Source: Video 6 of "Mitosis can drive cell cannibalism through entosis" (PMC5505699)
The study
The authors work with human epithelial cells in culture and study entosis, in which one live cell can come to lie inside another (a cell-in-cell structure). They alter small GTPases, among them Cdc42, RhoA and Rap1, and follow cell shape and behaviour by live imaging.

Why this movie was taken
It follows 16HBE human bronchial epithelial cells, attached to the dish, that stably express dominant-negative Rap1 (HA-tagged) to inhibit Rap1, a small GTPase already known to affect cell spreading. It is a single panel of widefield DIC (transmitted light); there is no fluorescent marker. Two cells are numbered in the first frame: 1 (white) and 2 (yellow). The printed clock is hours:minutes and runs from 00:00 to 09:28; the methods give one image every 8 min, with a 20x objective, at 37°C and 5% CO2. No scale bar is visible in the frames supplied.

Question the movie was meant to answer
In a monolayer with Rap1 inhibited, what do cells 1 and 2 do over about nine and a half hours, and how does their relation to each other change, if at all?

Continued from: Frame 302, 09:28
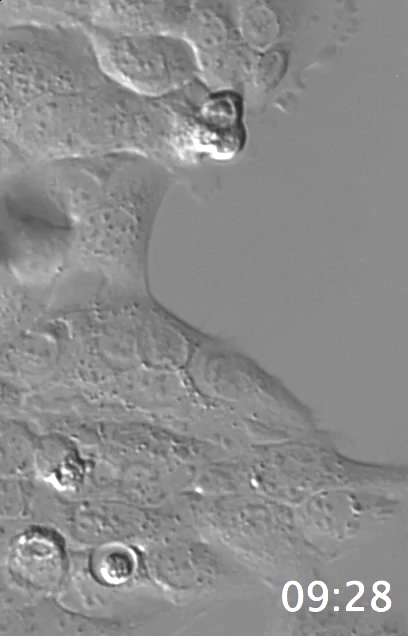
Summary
Rap1-inhibited 16HBE cells remain an attached sheet in which cortical contraction competes with adhesion and protrusion. Both numbered cells start flat (00:00). Cell 1 retracts, loses its anchors (01:12–01:36), rounds into a sphere with a probable metaphase plate (02:00–02:16) and divides (about 02:40). Its upper daughter lies over cell 2, the lower one over another neighbour.

The sisters then diverge. By 03:12–03:28 the upper daughter is a round body inside cell 2's outline, with cell 2's nucleoli outside its rim; at 04:00–05:20 the host nucleus is pressed against it. The lower daughter stays compact until about 05:12, then respreads as a granular neighbour (05:44). Cell 2 alternately contracts and spreads but stays attached. Between 07:36 and 08:00 the inner body narrows by about a quarter, and by 08:40–09:28 its core moves in a clear, circular vacuole. Known entosis uses cadherin contact and RhoA-myosin force; neither is measured here.

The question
Cell 1 rounds, partly detaches and divides (01:20–02:48). One daughter is then probably internalised by cell 2 within about an hour of division (03:12–03:28) and held there for about six hours, while its sister respreads outside. The relation thus changes from neighbours to inner cell and host. The evidence is nested boundaries, a displaced host nucleus and a contour followed from 03:20 to the end, blurred only at 05:52. It resembles the cell-in-cell structures in the study's other movies. DIC has no depth, so full closure and the exact moment of entry are not resolved, and the inner cell's viability is unknown. Without a control, Rap1's role cannot be judged from this movie.

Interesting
1. Mitosis coincides with the strongest loss of attachment, in cell 1 and in an edge cell (08:48–09:28). In other work, reduced Rap1-dependent integrin activation is part of mitotic de-adhesion, while mitotic cells hold neighbours more firmly (PMC10104879). Inhibiting Rap1 may extend this state past division and favour entosis. The association is clear, its cause uncertain. Test: compare control and inhibited cells with labelled chromatin and paxillin, and block mitotic entry.

2. Sisters born together meet different fates: one sinks into cell 2, the other overlaps a neighbour but respreads after 05:12. Differences in cortical tension, cadherin contact or host stiffness could decide this. Confidence is good for the difference, low for the mechanism. Test: image differently labelled membranes in 3D with a myosin reporter, and inhibit ROCK just after division.

3. The inner cell compacts more than four hours after enclosure, before its vacuole becomes visible. It could be starting to die or contracting more strongly; the capped body near cell 2 may be an older example, or a dead cell on top. Confidence is moderate for the shrinkage, low for the cause. Test: viability dye with LC3 and LAMP1 reporters.

